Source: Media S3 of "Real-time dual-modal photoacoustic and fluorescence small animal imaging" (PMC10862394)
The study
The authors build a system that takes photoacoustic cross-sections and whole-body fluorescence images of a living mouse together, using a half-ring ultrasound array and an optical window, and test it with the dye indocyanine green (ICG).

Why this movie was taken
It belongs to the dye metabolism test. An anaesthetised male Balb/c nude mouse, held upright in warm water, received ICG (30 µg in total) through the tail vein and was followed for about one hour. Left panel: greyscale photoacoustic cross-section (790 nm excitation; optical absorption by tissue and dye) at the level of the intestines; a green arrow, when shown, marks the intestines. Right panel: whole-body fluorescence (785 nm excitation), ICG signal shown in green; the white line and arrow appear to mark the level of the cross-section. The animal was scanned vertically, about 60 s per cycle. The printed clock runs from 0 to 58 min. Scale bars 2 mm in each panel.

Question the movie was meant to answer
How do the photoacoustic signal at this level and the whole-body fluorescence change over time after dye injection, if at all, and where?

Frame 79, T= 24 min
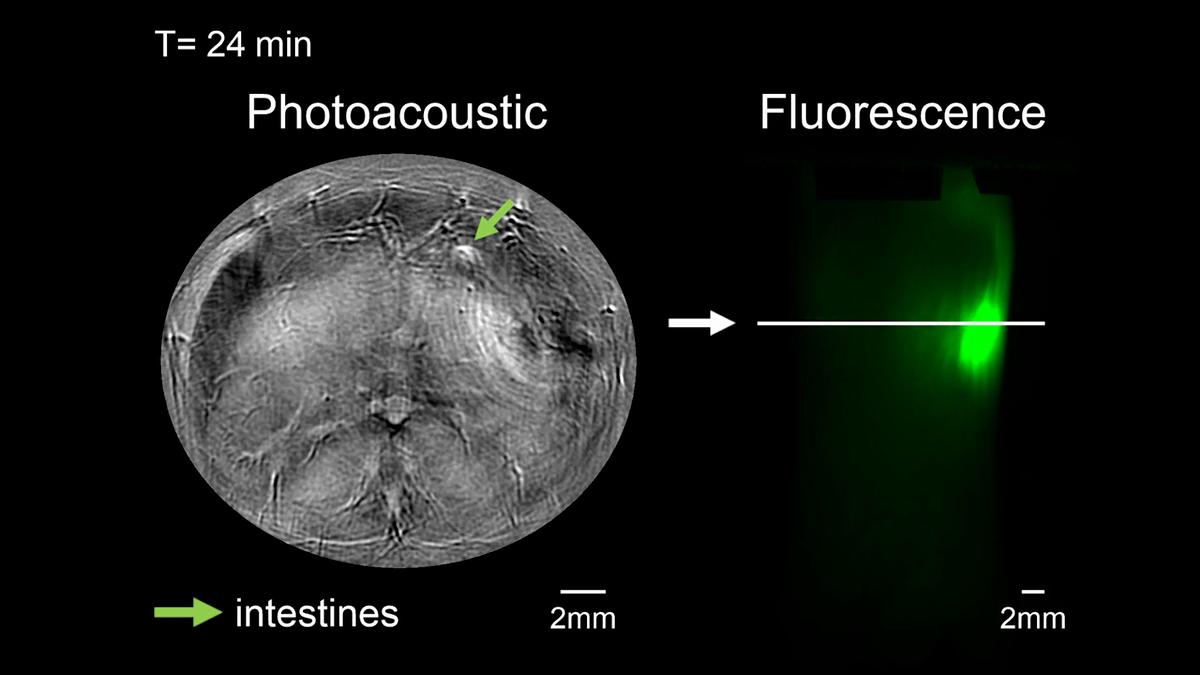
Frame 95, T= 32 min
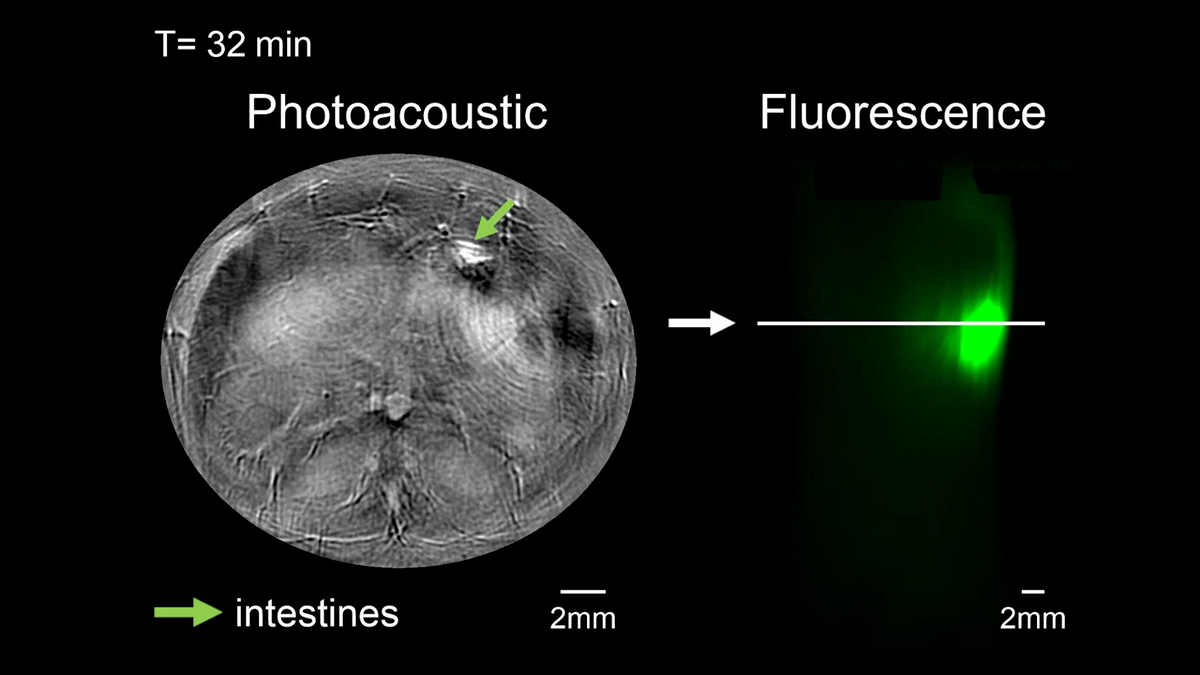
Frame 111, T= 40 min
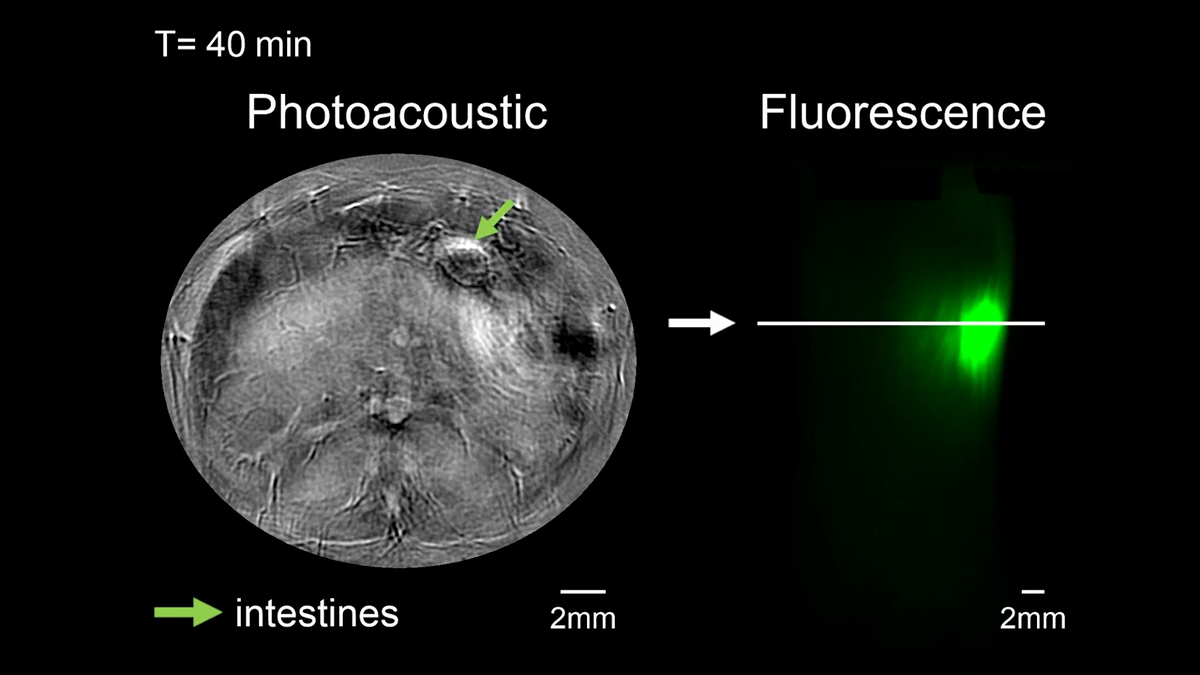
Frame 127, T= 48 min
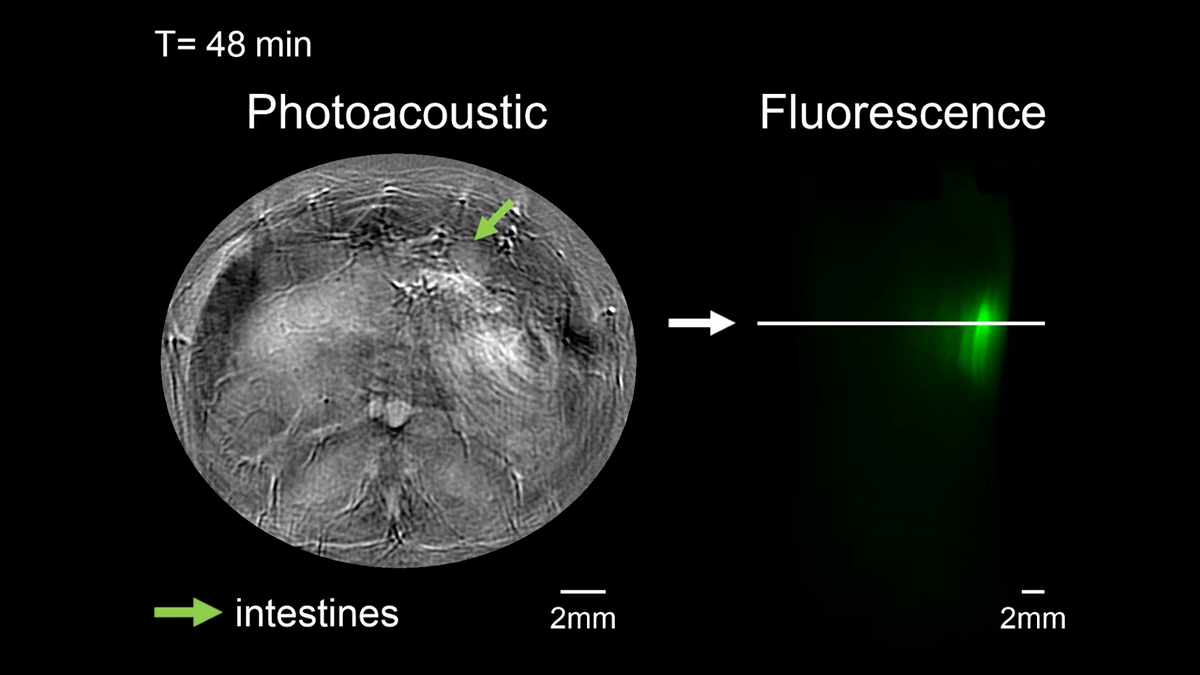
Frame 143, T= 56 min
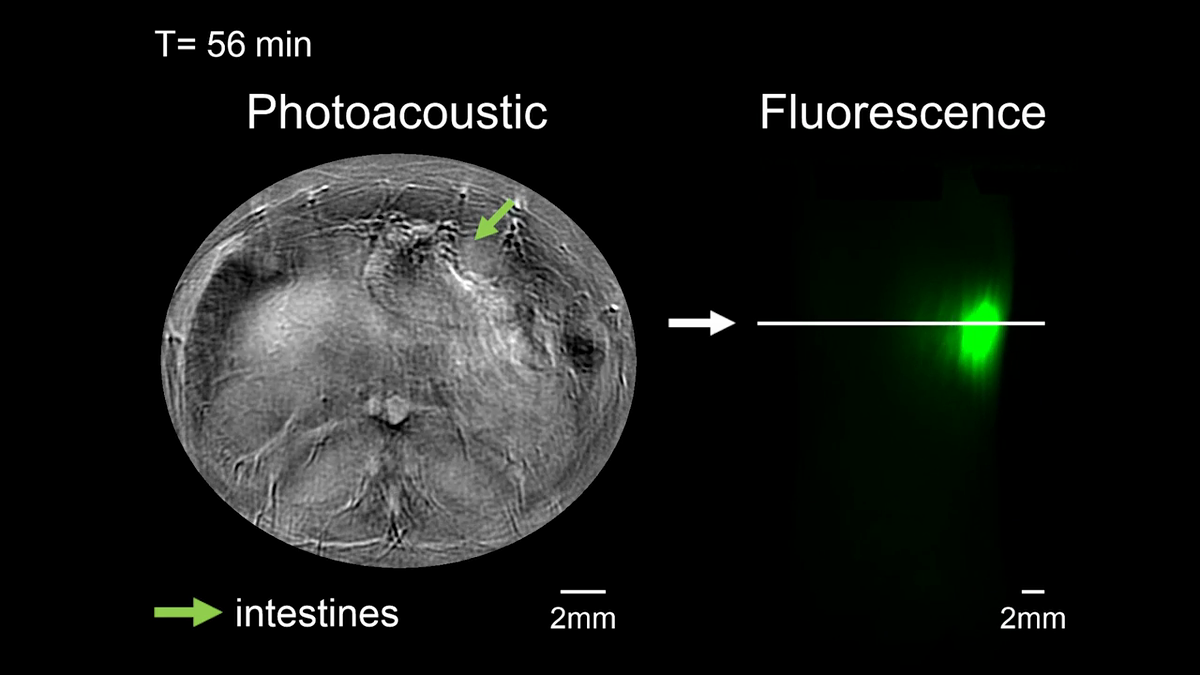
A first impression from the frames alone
Absorption in the marked loop and flank fluorescence take all four high and low combinations. Seen: the marked absorber brightens at 26 min while fluorescence is at a low; both are high at 28-32 and 38-41 min; both are low at 48 min; the cap is bright at 51-53 min while fluorescence remains a streak; the cap is gone at 56 min while fluorescence is broad. Inference: two dye-filled loops moving independently are the simplest account, so the paired panels may not be two readouts of the same dye pool. Self-quenching in concentrated bile could contribute when absorption is high and glow low, but it does not explain the whole-loop loss of absorption at 56 min. Different viewing depth and direction are another contributor.

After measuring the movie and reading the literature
Gut absorber and glowing flank spot often disagree
In one mouse given a near-infrared dye, the bright gut loop in the photoacoustic slice and the glowing flank spot disagreed in 19 of 43 paired images, probably because the two methods were seeing different stretches of gut, although that cause was not tested.

What could not be tested comes first. One wavelength, one slice level and one mouse cannot show that the loop's absorber is ICG, where every dye-filled loop lay, or whether this happens in other animals. The cause below is inferred.

After injection, ICG passes from liver through bile into the gut. The authors show the 30 min pair, when loop and flank focus are both bright, and call the methods consistent overall. Over the whole movie they agree less well: from 16 min on, 19 of 43 pairs are discordant and 24 agree, 22 of them both high. A second measure of the loop, from a check, also gives 19 of 43.

The flank glow peaks at about 19 min, collapses at 26 min, recovers, collapses at 48 min and partly recovers from 55 min. Media S2, the same mouse and session, repeats both troughs (Spearman 0.94), and background fluorescence declines smoothly, so the troughs are not exposure changes. The marked absorber is at most a small spot up to 22 min, when the glow is greatest. It is bright from 28 to about 42 min, changes shape, re-forms a cap at 50-54 min and is gone by 57-58 min.

The first reader's claim of all four states in frames 79-143 does not hold firmly. High glow with low absorption is there in only 1 of 33 pairs, and that one is marginal; the clear cases are at 17-21 and 57-58 min. At 48 min absorption was not low, but ragged and about 1.3 mm deeper. The 26 min mismatch depends on the measure. The 51-53 min mismatch holds on both.

The signals lie about 3.6 mm apart laterally, and no separate glow appears over the loop when it is bright and the focus dim. The loop is about 14 mm from the back, and the camera probably faces the back, though the paper does not say. ICG fluorescence is quoted as reaching about 4 mm. Two stretches of gut is therefore the best account, about 65%. Evidence against it: a fixed-box loop mean correlates with the glow at 0.51, and the medial halo is larger late than before the loop appeared, so a shared pool is not excluded. Quenching would need concentrations near the injected solution.

The principle is known. The source invokes scattering for the vena cava, and PMC4244636 describes blurred organs in dorsal fluorescence views. What remains is a caution, from one animal, that the paper's 30 min agreement is not the only state.

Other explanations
1. One connected dye pool moving between focus and loop, or a shared pool partly out of slice (about 20%). For: 22 of 43 pairs both high, FL dips as the loop fills at 26 min, fixed-box correlation 0.51, larger late halo. Against: 19 of 43 discordant; FL recovers by 28 min while the loop stays bright.
2. Self-quenching as main cause (about 5%). ICG weakened at >=0.25 mg/mL in vitro; the dose was 30 ug at 0.3 mg/mL, so the whole dose would have to sit in about 0.12 mL. Does not explain the lateral offset. Gut concentration is untested.
3. Local bowel movement out of the thin slice as main cause (about 5%). Could explain the 57-58 min loss; spine and back stay fixed, so not stage drift.
4. Absorber in the loop not ICG (about 5%). One wavelength, so not excluded; animals were fasted 12 h.
5. Display or exposure change: rejected by smooth background and Media S2.

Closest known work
Nearest: PMC4244636 (opened, passages): oral ICG from stomach to intestine in mice by optoacoustics; says fluorescence reflectance imaging was limited to dorsal views where photon scattering makes stomach, liver and intestine hard to separate. Same principle; no simultaneous in vivo fluorescence, and oral dosing. Left as new: only a paired minute-by-minute example, in one mouse, of biliary ICG signals disagreeing.
PMC10862394 (source, opened): same movie; explains a deep-vessel PA/FL mismatch by scattering, calls the gut data consistent.
PMC3266258 (opened, passages): intravenous ICG in liver and gallbladder, checked by cryosection fluorescence; no intestinal course in the passages read.
PMC10427354 (opened, passages): oral ICG transit in humans; about 4 mm depth for ICG fluorescence, 1.5-2 cm for optoacoustics.
PMC13382320 (opened, passages): photoacoustic gut motility in neonatal rats with India ink; cites the source.
PMC10362199 (opened, passages): ICG fluorescence weakens at >=0.25 mg/mL.

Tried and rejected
Pixelwise PA-FL correlation: no pixel beat the 95% circular-shift null (0.82 vs 0.84), so no PA counterpart of the focus was found. A predicted flank region (PA x about 558) gave 0.48 from frame 45 (p about 0; 0.41, p 0.02 with Media S2), 0.47 from 63 (p 0.08) and 0.21 from 79 (p 0.40). The mirror control also reached 0.49, p about 0, in one of six tests, so these p-values are weak. The fixed loop-box mean correlated at 0.51 from frame 63 (p about 0; 0.47, p 0.05 with Media S2), against independence; this mean mixes bright cap and dark lumen and falls from 148 to about 100 before the loop brightens, so I rely on it less. Lag scan: best values 0.44 and 0.52 at lags of opposite sign for two PA measures, no lag claimed. Search for a second FL peak over the loop: none, but sensitivity inside the halo was not calibrated.

